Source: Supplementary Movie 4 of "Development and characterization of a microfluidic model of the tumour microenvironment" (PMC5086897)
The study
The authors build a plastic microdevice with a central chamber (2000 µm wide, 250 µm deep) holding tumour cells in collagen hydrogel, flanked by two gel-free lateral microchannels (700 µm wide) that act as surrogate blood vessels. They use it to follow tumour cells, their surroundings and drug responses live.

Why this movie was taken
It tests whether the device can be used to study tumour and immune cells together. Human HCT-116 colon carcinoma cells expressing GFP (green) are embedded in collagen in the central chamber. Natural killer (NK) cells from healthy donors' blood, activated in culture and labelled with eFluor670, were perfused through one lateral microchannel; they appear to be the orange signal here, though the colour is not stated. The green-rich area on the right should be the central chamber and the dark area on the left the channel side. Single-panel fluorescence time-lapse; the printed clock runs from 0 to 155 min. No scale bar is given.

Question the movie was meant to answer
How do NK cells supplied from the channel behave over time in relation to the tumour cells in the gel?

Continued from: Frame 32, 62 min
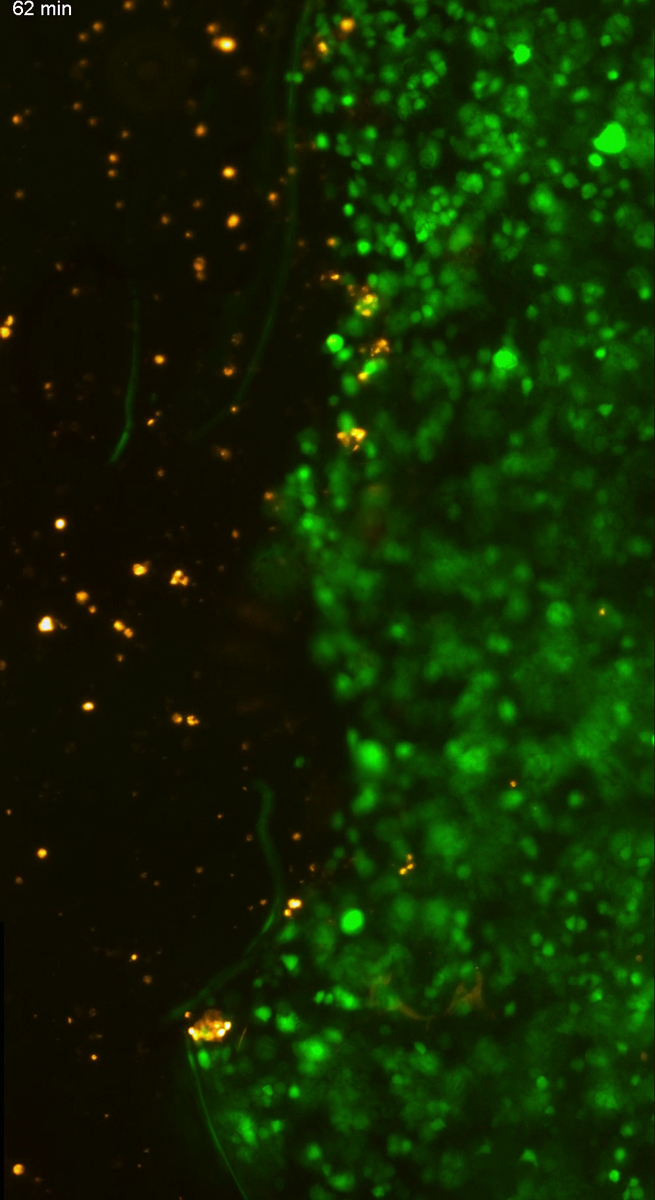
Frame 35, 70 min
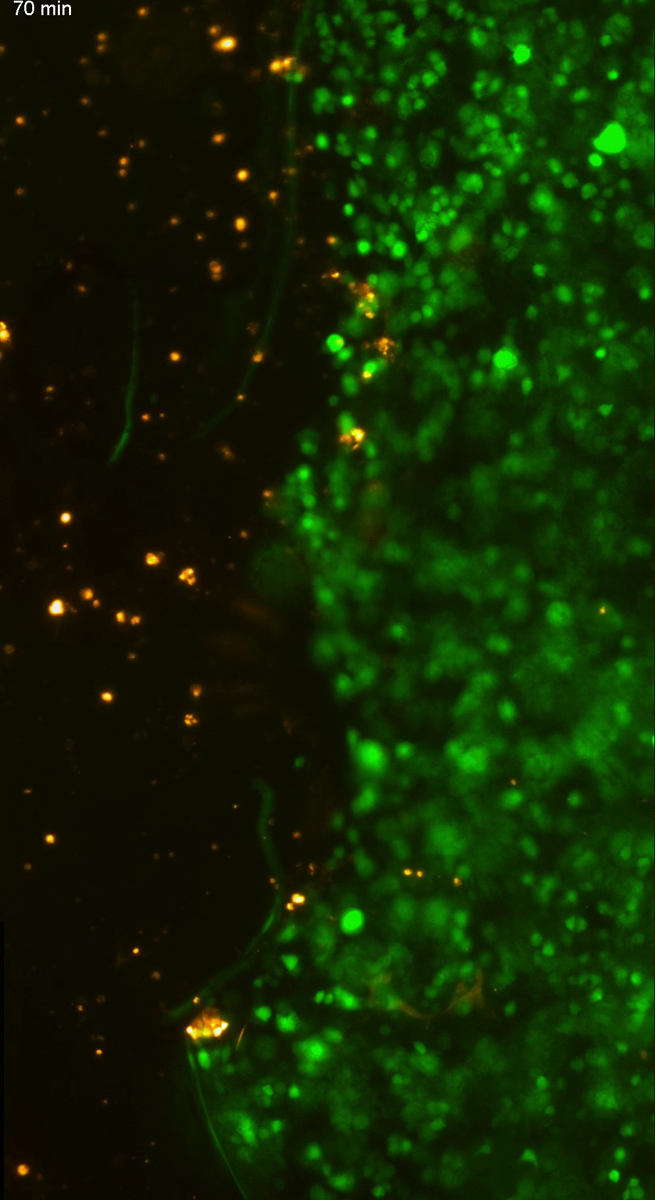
The NK group inside the tumour border breaks up. It turns sideways by 65 min, then one member pulls away gelward, ending about three to four cell diameters from two companions that barely move. Separate behaviour fits individual crawling, with companions held by matrix or targets, but loosely bound cells at different depths, or over the gel, could also be carried apart. Fainter labelled bodies elsewhere over the tumour are also moving gelward, so the leader's direction is not its own. Its early pace, about half a cell diameter per minute, lies within the range reported for human NK cells in collagen (PMC6650390), if a cell is about 10 µm wide, so speed alone cannot decide.

Near the top, two NK cells do the reverse. They leave the tumour margin mainly after 65 min, cross several cell diameters channelward against the gelward drift of nearby cells, and come together. NK cells are known to scan and abandon targets, so this may be search without a lasting synapse. Their pace, near a cell diameter per minute, is fast for crawling, so a local eddy is a strong alternative.

In mid-channel, a touching pair also separates. The other upper-margin NK clusters and the lower clump mostly hold. The GFP image stays unchanged and cannot report killing.

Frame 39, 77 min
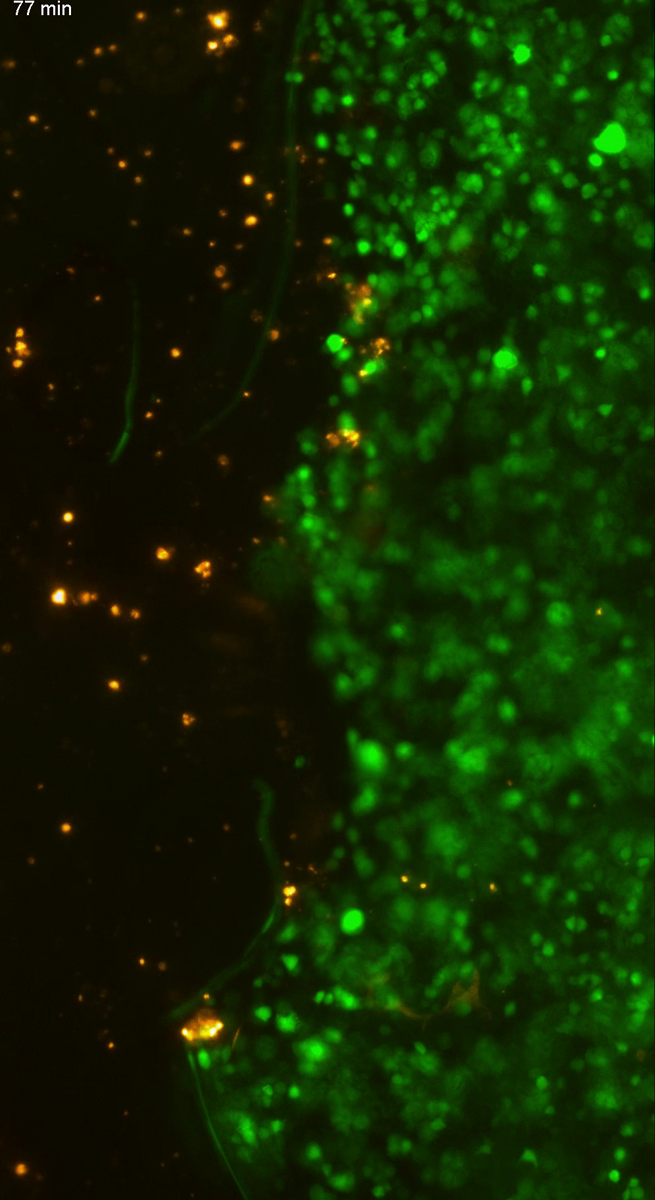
The NK cell that split off at the lower edge pushes on gelward at a steady pace, gaining about three cell diameters among GFP-positive cells, while its two companions stay nearly in place and loosen slightly. Two fainter labelled bodies at other places over the tumour travel gelward in parallel, at similar or somewhat higher speed. Such common direction weakens the case for one cell crawling on its own. Seepage through or over the gel, with the companions held, explains it as well, as would a shared attractant gradient. Depth, and so true entry into collagen, is still unproven.

The two NK cells that left the tumour margin near the top continue channelward, fastest in the first 5 min, and end beside another bright NK clump that has itself shifted. Most nearby free cells drift gelward, so homotypic NK attraction or a searching crawl is possible; an eddy remains an alternative.

At the upper margin, one cluster changes from compact to spread sideways, with part reaching channelward while the rest stays on its tumour cell, suggesting probing rather than firm arrest. A multicellular NK cluster also drifts into view from the far channel. The large lower clump largely holds. The unchanging GFP image gives no reading on killing.

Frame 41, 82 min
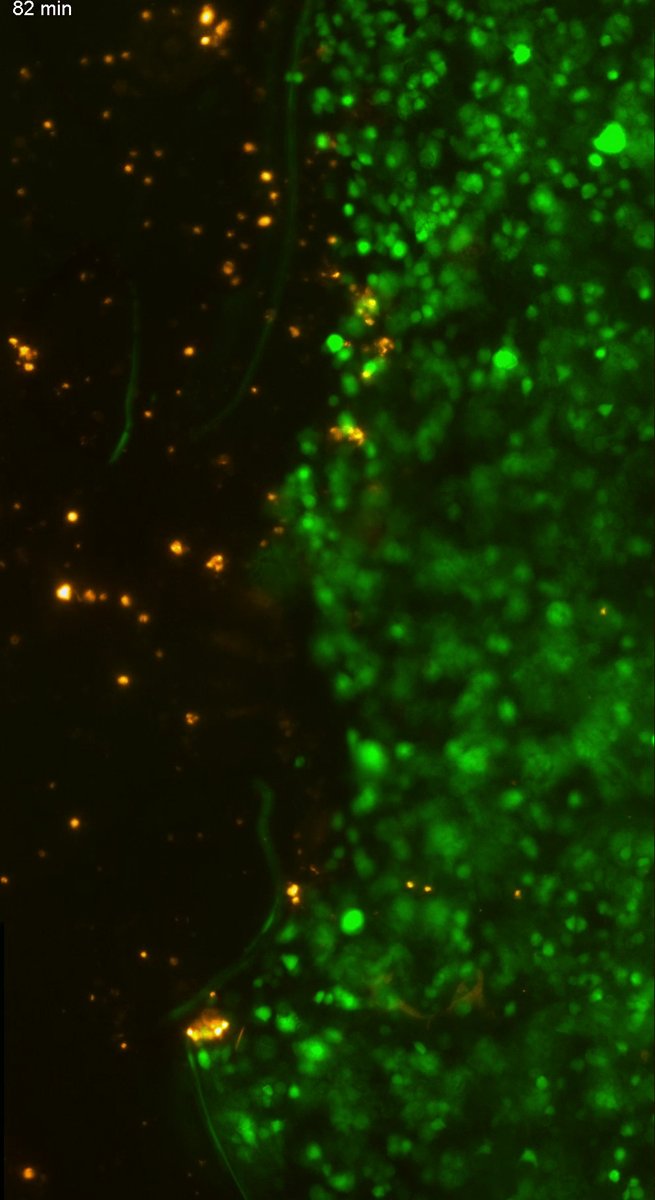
The leading NK cell inside the tumour border moves about two cell diameters farther gelward among GFP-positive cells, at a nearly even pace, while its two companions hardly separate from each other. A fainter deep body also runs gelward ahead of it and leaves view. Crawling and carriage by fluid both remain possible, with depth still unresolved.

Labelled clusters held at the margin, specks in the tumour and a faint fibrous structure all jump gelward together by about a third of a cell diameter between 77 and 80 min, a registration step in the NK channel. The GFP cells do not jump with them at all. The GFP layer is therefore most probably a single still image laid under the NK frames, and steady GFP says nothing about tumour-cell movement or survival. Several mid-channel NK cells exceed this offset, so real transport continues; a few barely move.

At the upper margin, the spread NK cluster draws onto its tumour cell by 80 min, then stretches again, consistent with reversible probing rather than stable engagement. Near the top, the gathered NK cells also rearrange, one lengthening and shifting channelward, which suggests motility within a loose aggregate.

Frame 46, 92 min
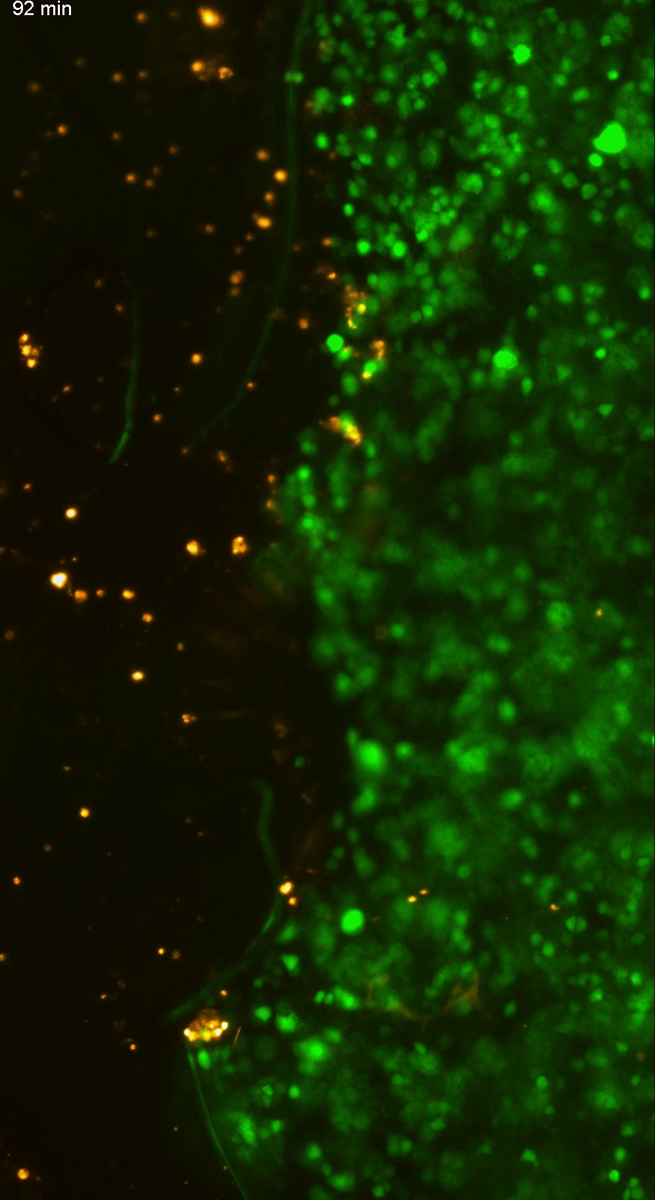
The lower-edge NK leader moves at a fairly even pace, about three cell diameters farther gelward among GFP-positive cells, while its two companions turn about each other almost in place. Anchored labelled structures shift slightly channelward near 87 min, so registration error cannot explain this advance. It is not alone, however: fainter labelled bodies higher in the tumour travel gelward on similarly straight, steady courses. Unbroken straight runs in parallel look more like transport by a slow current than like NK search, in which activated cells on two-dimensional surfaces spent only about 12% of the time in directed migration (PMC4170134). A common attractant gradient is not excluded, and depth is still unresolved.

Near the top, the loose NK aggregate splits. One part stays while the other moves progressively down the channel by several cell diameters, so that homotypic association was weak or transient.

In mid-channel, a bright NK clump and a neighbour turn relative to each other with nearly constant spacing, joined by a faint thread. This may be a membrane tether, which NK cells can form, or just debris. A nearby triplet drifts gelward faster than this pair.

The upper-margin cluster tilts across its tumour cell without leaving, suggesting continued probing while adhered. The GFP layer, apparently a still, cannot report killing.

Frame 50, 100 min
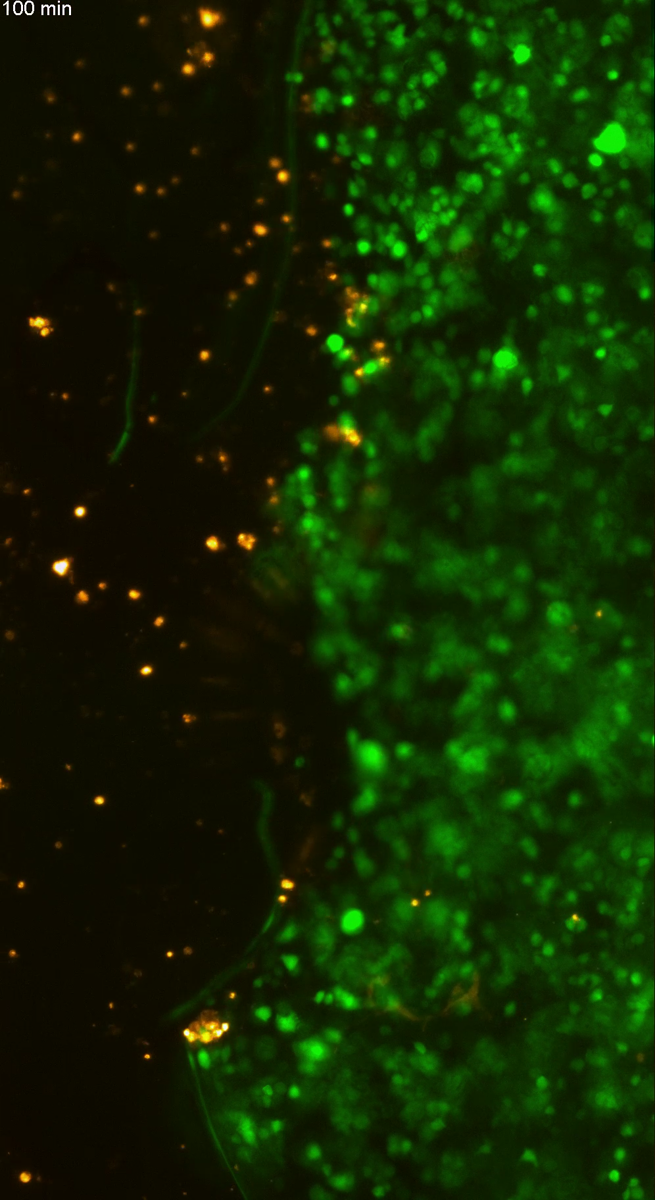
The leading NK cell inside the tumour border gains another two cell diameters or so gelward at a fairly even pace, while its two companions and a labelled speck elsewhere in the tumour barely move. By 97–100 min it passes onto a GFP-positive tumour cell without slowing, so no contact-induced arrest is seen; it may lie at another depth. Fainter labelled bodies higher over the tumour advance gelward in parallel at a similar pace, so a current affecting mobile cells, while others are held, explains the motion at least as well as crawling.

In mid-channel, an NK cluster advances, then stops just short of the margin after about 97 min, and a bright NK body behind it closes part of the gap. Slower fluid or adhesion near the gel edge would both do this, and either would concentrate NK cells there. The bright clump with the faint thread climbs away from its nearly stationary neighbour, so the constant spacing I described did not last and any tether is extensible or weak.

At the upper margin, one cluster stretches channelward while keeping hold of its tumour cell, and the cluster above it loosens, consistent with continued probing. The GFP layer still does not change at all and cannot report killing.

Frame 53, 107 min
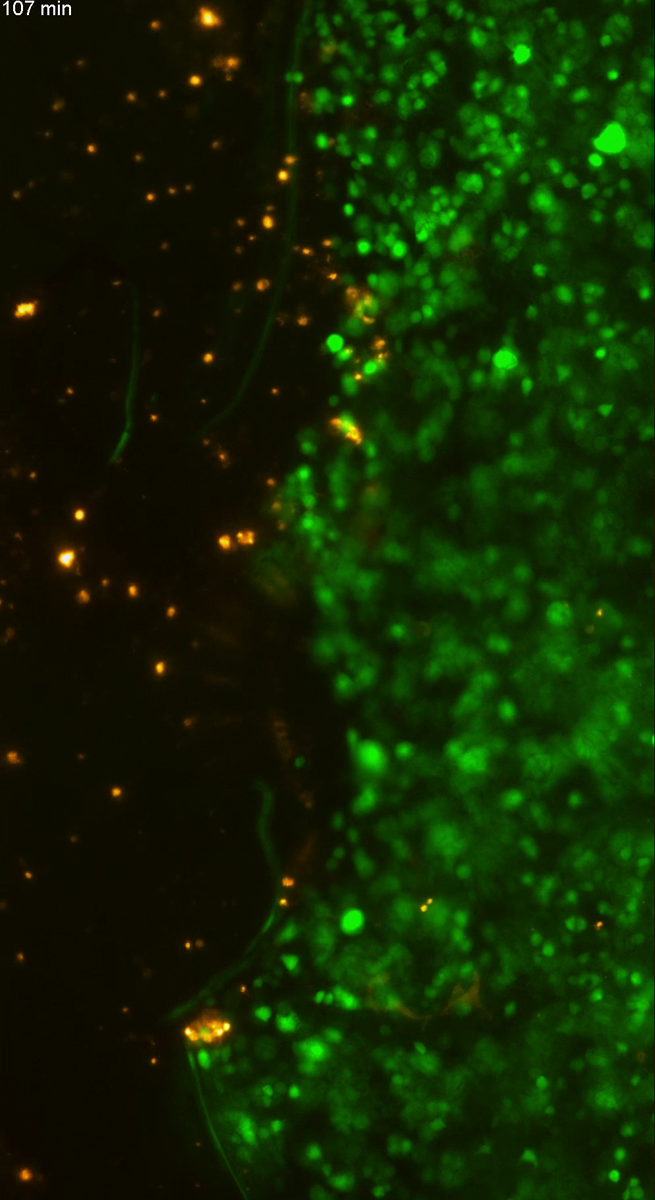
NK cells are now separating into cells that travel and cells that hold on. The leader inside the tumour border moves on gelward, gaining about two cell diameters at an even pace and leaving the tumour cell it overlay, while a labelled speck higher in the tumour stays put. Its two companions advance less than a cell diameter and draw together until they nearly touch. Three fainter bodies higher over the tumour keep pace with the leader, in parallel. Held cells among travelling ones therefore look more like differences in anchorage or depth within a common current than like one unusually motile cell, though crawling is not excluded.

In mid-channel, the NK cluster that stopped short of the margin remains fixed, and the bright body behind it closes in until the two all but touch. This supports arrested cells seeding larger aggregates, with adhesion still unproven. Another multicellular cluster, in the far channel, moves away from the gel while tightening, although most free cells drift gelward; an eddy or active movement could explain it.

At the upper margin, the cluster stretched channelward pulls that extension back onto its tumour cell by 107 min, consistent with reversible probing. The still GFP layer cannot report killing.

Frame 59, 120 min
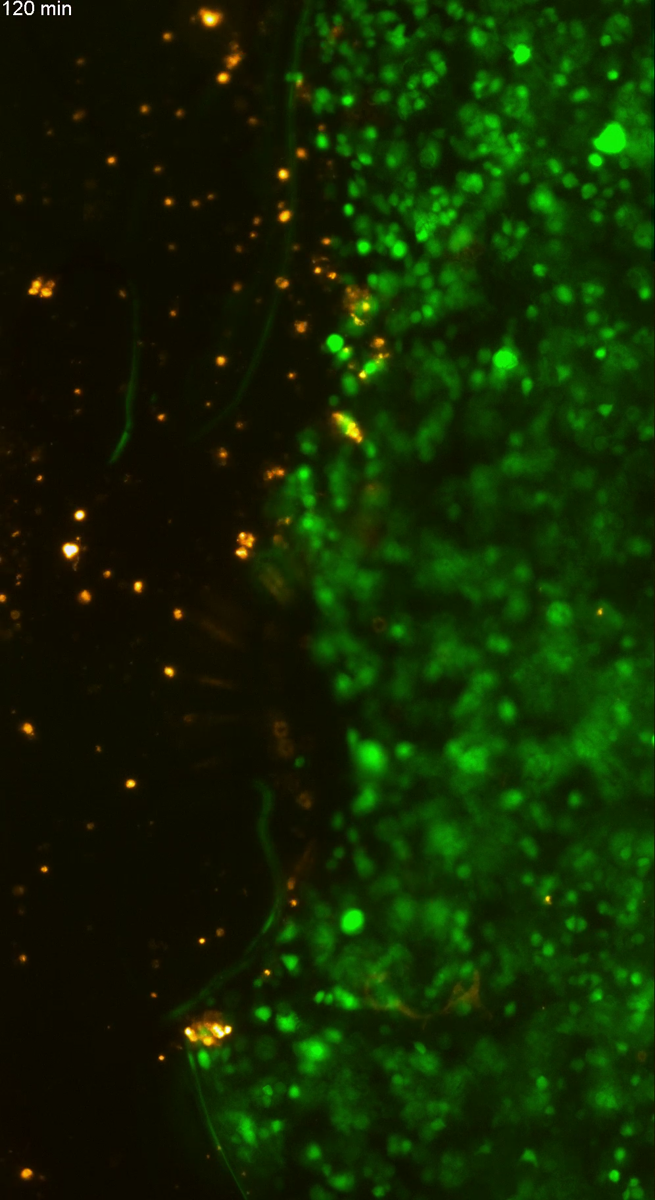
The mobile NK cells over the tumour are abruptly pushed back together. Between 107 and 112 min the leading cell's signal disappears from its deep position and a matching body appears four to six cell diameters channelward, while a fainter body higher up makes an equally long jump. The two near-stationary companions shift back by about a cell diameter, dim and are lost. A speck elsewhere in the tumour does not move, so this is no stage shift. Identities across the jump are inferred, but independent crawlers would not retreat in unison at over 10 µm/min, if a cell is about 10 µm wide. A pulse of fluid or pressure in or over the gel is the best explanation. The leader-like body then creeps gelward again by 120 min.

At the gel edge, NK cells assemble into larger aggregates. The bright body that had closed on the arrested mid-channel cluster makes contact by about 112 min, then swings around it until the two sit stacked, while the cluster itself hardly moves. This supports NK–NK adhesion, although weak flow could turn the body too. Just above, two small NK cells at the tumour margin come together by 117 min into one elongated body.

The far-channel cluster reverses, drifting gelward while loosening into about four cells. The lower clump holds, and the still GFP layer cannot report killing.

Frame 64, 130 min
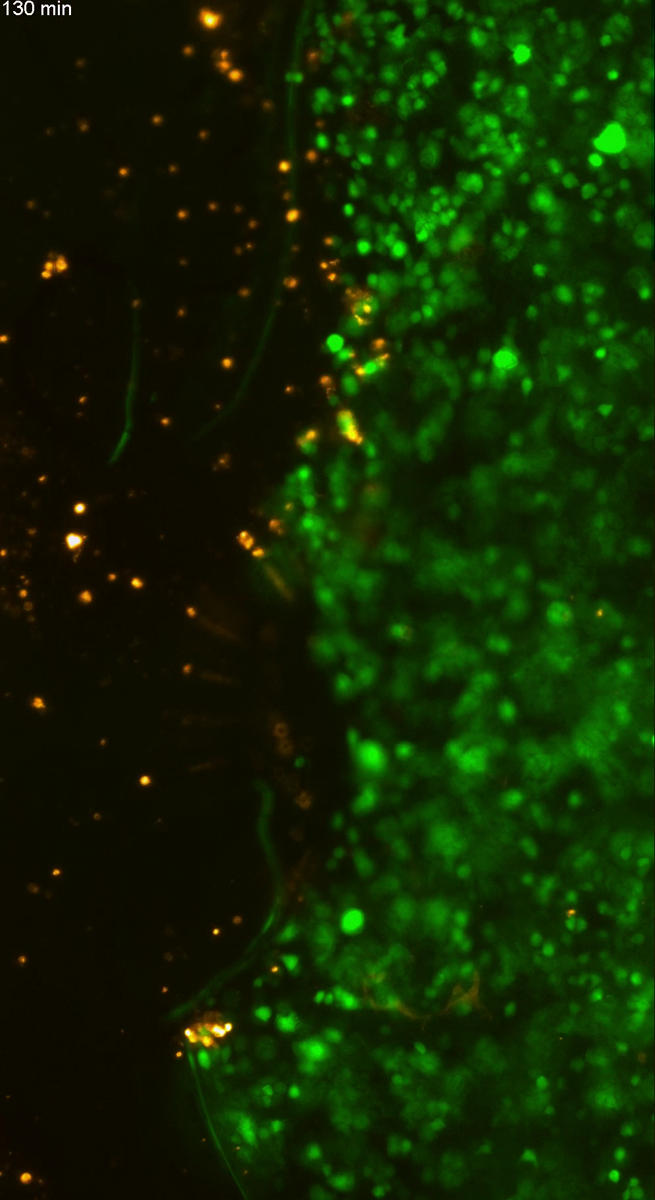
Individual NK cells close on the tumour margin by separate routes. The small two-cell body formed by 117 min climbs along the edge for about four cell diameters, quickest after 127 min, and ends overlapping a GFP-positive tumour cell. A single NK cell just above travels the opposite way, down past a bright tumour cell, and looks elongated on arrival. Most free NK cells beside them barely move, so shared channel drift explains this poorly and crawling is plausible, although an eddy, or overlap at different depths, is still possible.

Inside the tumour, the leader-like body that was pushed back by 112 min hardly moves until about 122 min, then advances about two cell diameters gelward, while a speck stays put. Bodies higher over the tumour also resume or enter gelward motion after about 122 min, at a similar pace. Recovery after the setback is thus shared, which again favours fluid transport over individual migration.

In the stacked NK aggregate, the lower member swings gelward without detaching, consistent with adhesion. The lower clump holds. The still GFP layer cannot report killing.

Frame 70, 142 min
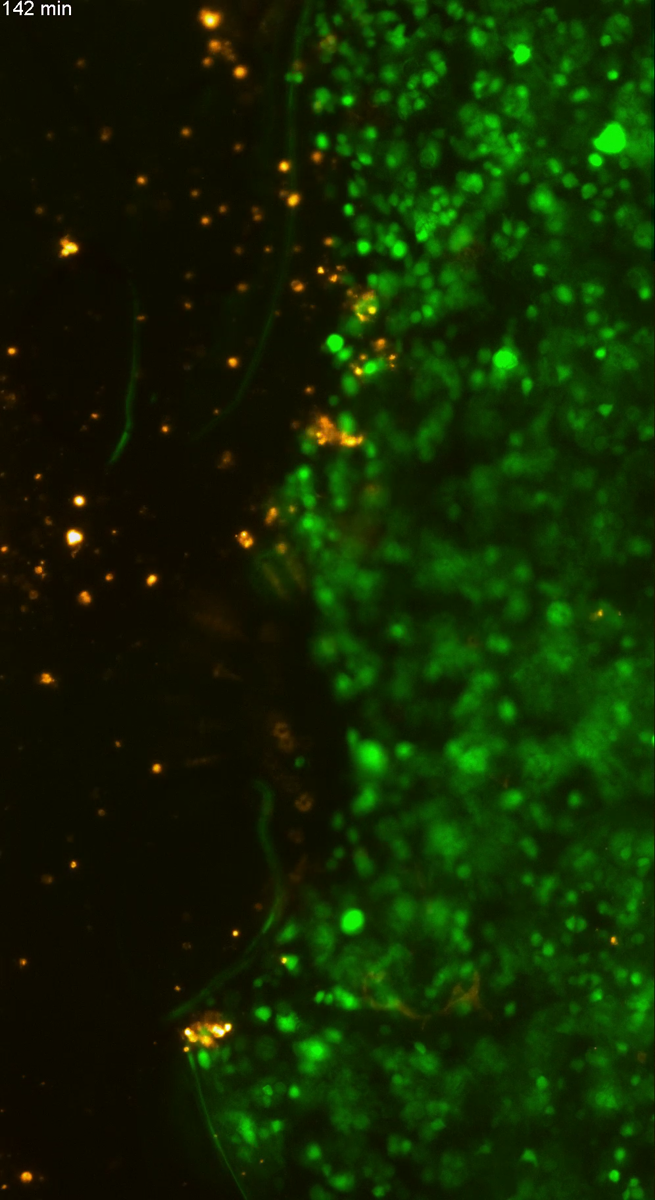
NK cells at the upper margin now gather on one tumour target. By 135 min the loose cells just above have dropped onto the cluster at the GFP-bright tumour cell, and the neighbouring NK body has joined it, forming one sideways-spread mass that then holds with only small outline changes. Quick convergence followed by arrest suggests active recruitment or NK–NK adhesion over a target, although overlap at different depths, or clumps drifting together, is possible.

Other NK–NK contacts prove reversible. The lower member of the stacked mid-channel aggregate pulls away gelward by about two cell diameters while its partner stays put, so the firm adhesion I inferred was temporary. The loose far-channel cluster tightens again by 137 min.

Inside the tumour, the labelled body that had been pushed back advances roughly four cell diameters, along nearly the same line the leader took about 40 min earlier, while a speck stays fixed. Bodies higher up move gelward in parallel. A repeated path and common direction fit a streamline in or over the gel, though a matrix track or attractant gradient could also guide cells. The lower clump holds. The still GFP layer cannot show what happens to the covered tumour cell.

